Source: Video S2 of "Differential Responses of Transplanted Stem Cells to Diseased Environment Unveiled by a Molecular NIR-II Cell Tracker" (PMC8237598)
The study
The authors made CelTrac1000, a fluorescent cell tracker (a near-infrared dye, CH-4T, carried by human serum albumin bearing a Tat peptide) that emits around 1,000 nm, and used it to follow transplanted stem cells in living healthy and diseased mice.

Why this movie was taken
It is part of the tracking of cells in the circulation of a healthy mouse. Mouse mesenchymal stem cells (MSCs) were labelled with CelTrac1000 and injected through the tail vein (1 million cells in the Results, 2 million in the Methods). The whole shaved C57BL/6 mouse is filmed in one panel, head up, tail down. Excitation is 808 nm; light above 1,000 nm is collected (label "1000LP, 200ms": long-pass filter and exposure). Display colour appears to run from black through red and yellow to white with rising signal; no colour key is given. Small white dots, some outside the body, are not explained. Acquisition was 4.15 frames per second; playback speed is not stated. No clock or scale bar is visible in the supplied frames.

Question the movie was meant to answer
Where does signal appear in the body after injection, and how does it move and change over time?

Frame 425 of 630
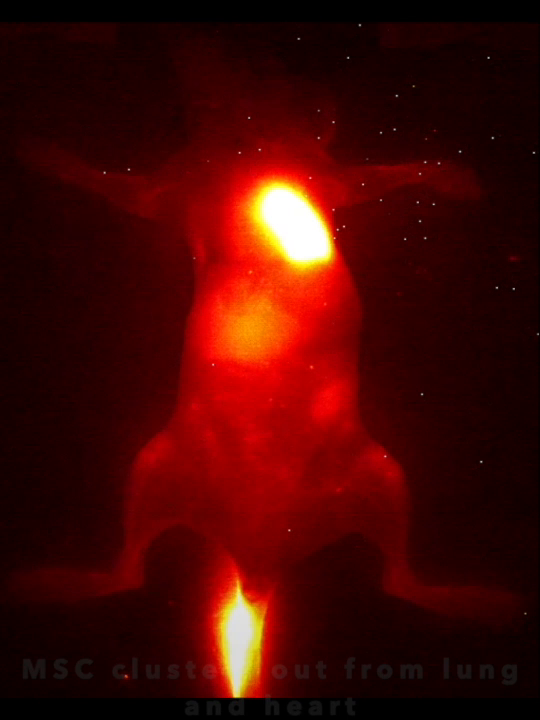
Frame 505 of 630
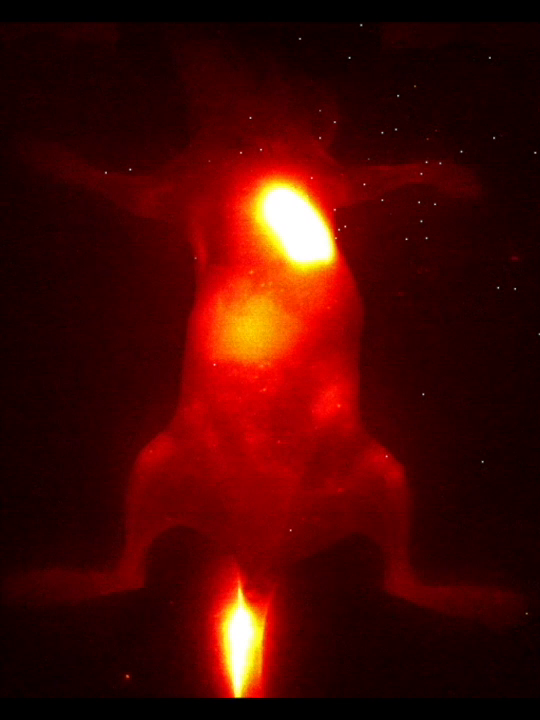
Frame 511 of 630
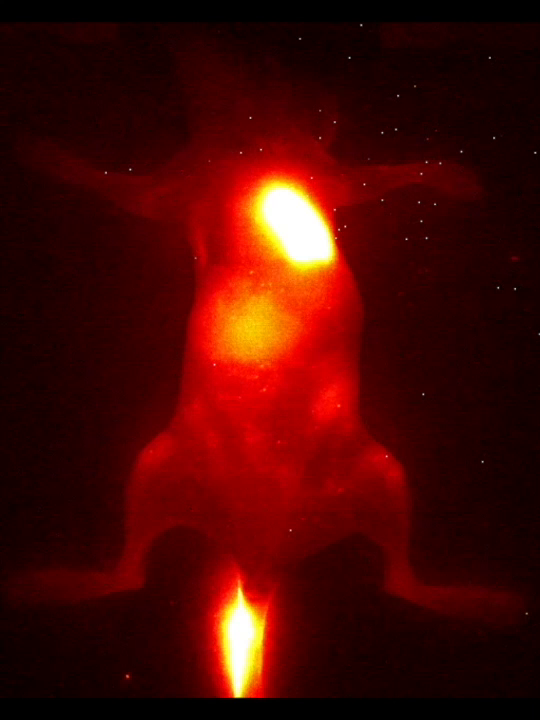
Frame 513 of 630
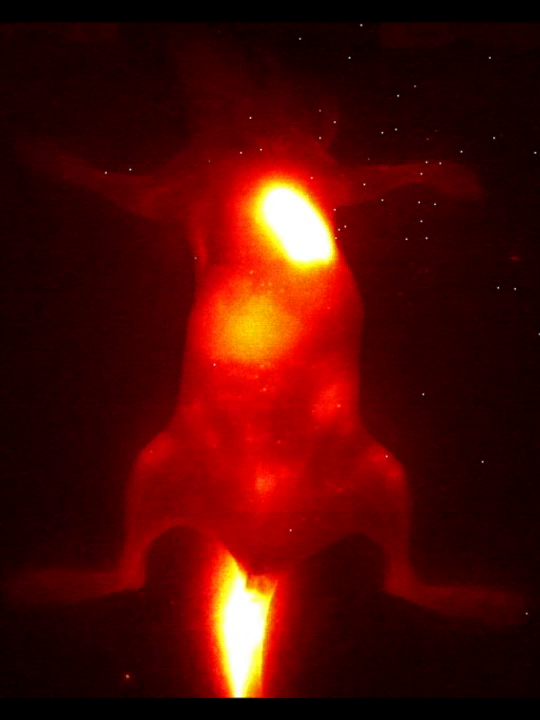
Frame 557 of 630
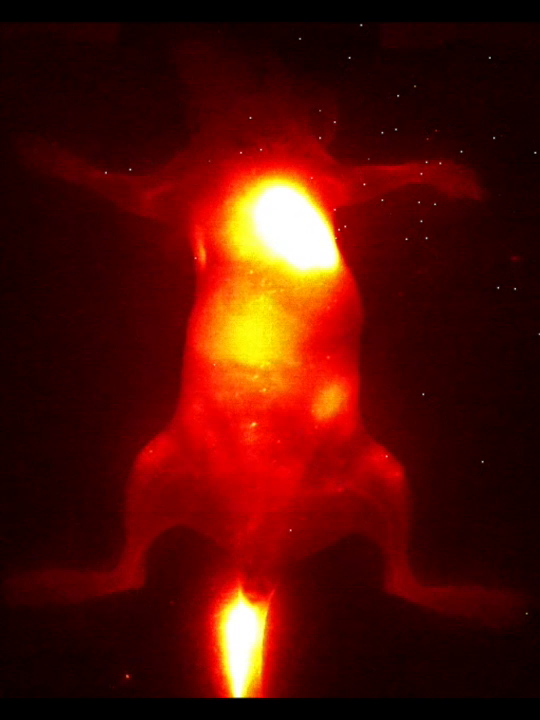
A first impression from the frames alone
A small point creeps, pauses and stops along a long superficial path. Seen: a point moves tailward, dims, pauses, then it or a follower continues on the same line and rests beside the oval, while other points move in different directions. The route is roughly a tenth of body length. Known: freely flowing blood would clear this distance quickly, and a single capillary is far shorter than this path. Inference: a larger vessel must be carrying something slowly, such as an MSC cluster dragging or plugging the lumen, with repeated arrest and release. Because the point is sharp it is probably superficial, so its stop at the deeper, blurred oval may be only a projection. Dye aggregates could behave alike.

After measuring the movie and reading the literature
Injected specks slow, stick and sometimes restart
In a living mouse given labelled stem cells, all six bright specks that could be followed in the belly slowed and came to rest, and two of them, including the listed one on the left flank, later moved again; whether they are clumps of cells is untested.

What could not be tested comes first. Nothing here identifies the bright points as cells: there is no cell-specific marker, no vessel label, no cell-free dye filmed at this speed, and only compressed video. The probe-only mice in Figure 5 are stills and organ averages.

The observation itself holds. The listed flank point stands far above noise, nothing like it occurs in the same box over 281-400 (0 of 60 kept frames, against 55 of 63 during the track), and the body is still at the frames sampled over 425-497. It enters as a streak, brakes from about 4.7 to 1.8 px per video frame, becomes dim and still at 435-445, is bright again at 451, crawls at about 0.5 px per frame, turns sideways at 485 and rests from 503 to 545. At 547-553 it shifts about 8 px and is then lost against the brightening oval. So its last restart is seen, but where it went is not.

It is not alone. Six points could be followed, and 6 of 6 slow and come to rest. Only 2 of 6, the listed one and a midline one, clearly move again, and the midline shift is small and late; a third is doubtful. One of the six follows the listed point down the same trunk at 539-547, leaves near (309,358) and stops at (332,360). That is one event supporting a branching vessel.

The simplest reading is that particles too large for the next vessel lodge, and some are pushed on. Lodging is the stronger part, release the weaker. The mid-track dim pause speaks against a simple single-particle story: over half the signal is lost and the spot nearly vanishes at 447, so a fragment plus follower, or a compression ghost, remains possible. A large vessel is not required, because the first stretch is fast and the slowing develops along the route. Absolute speeds are soft: text, supplement and Figure 3c disagree on exposure and interval.

The source paper reports cluster traffic and plots three clusters for 580 ms in a box that leaves out this track; I found no mention of halts or restarts. In lung, stem cells hopping and stopping abruptly at vessel junctions are already described, and arrest with release is in a published distribution model. The cremaster study most likely to cover systemic arrest could not be opened. What remains new is modest: a few tracks seen through intact skin outside the lung. S1 has one slow point without a clear halt; S3 and S4 cannot test it. Time-stamped raw frames and a cell-free injection filmed alike would decide most of this.

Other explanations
1. Dye-protein aggregate, debris or microthrombus carrying dye: about 0.3 for contents; would lodge alike. The paper's probe-only mice (Fig. 5) are stills and organ averages, infarct mice, 1 h onward in the pictures: no test of moving points.
2. Two particles at the dim pause (first leaves or splits at 433-435, follower arrives 449-451): about 0.35. For: flux about 1,800 to 500-800, then 281 at 447, upstream smear at 449-451. Against: one line; similar brightness before (about 1,800-2,200) and after (about 1,900-2,700); no departing piece seen.
3. Dim pause partly compression ghost or frame blending: about 0.25. Patch is frozen at 441-443 but updates at 439-441 and 443-445 with the spot still there. The 503-545 rest does not depend on this.
4. Fixed spots flickering, drift, noise, hot pixels: under 0.03 for the listed track.
5. Lymphatic or vein: about 0.1 for the listed point; unresolved for the headward midline point and for S1.
6. Body-wall or gut movement: about 0.05 for the listed track (six points move in different directions); higher, about 0.25, for the small late midline shift.

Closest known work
Nearest opened: PMC7933415 (passages): intravital microscopy of single MSCs in mouse lung; hops through capillary segments, abrupt stops at vessel junctions, size-limited. Same: hop and arrest. Differs: lung, single cells, exposed tissue.
PMC4770280 (passages opened): MSCs trapped in small vessels of lung and liver; model with arrest and release. Same: arrest and release as an idea. Differs: no tracked path outside those organs.
Not openable: PMC3700384 (cremaster, Toma 2009) and PMC4270897 (Teo 2015): leads only, and Toma may already cover systemic arrest.
Search opening only: PMC13197843 (tumour-cell clusters break at model bifurcations); PMC6774022 (NIR-II MSC map after joint injection).
Left as new: a few whole-body, through-skin tracks outside lung and liver regions with halts, 2 of 6 with later movement.

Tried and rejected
- Flicker of fixed spots: rejected. Drift: rejected for 425-497.
- Dim spot already at the pause site: none before 431.
- Earlier passage on the path in 281-404: none seen. One later passage shares only the trunk.
- Second surge from the tail at 513 does not dislodge the resting point.
- My earlier wording that the point 'leaves': narrowed to a shift of about 8 px, then loss against the oval rim.
- Frame rate from repeated frames: failed.
- First automatic tracks of the follower and lower point failed; reseeded tracks worked. Midline and sideways tracks fail before 451 and 443, so their origin is unknown.
- Fig. 3c not matched to frames.

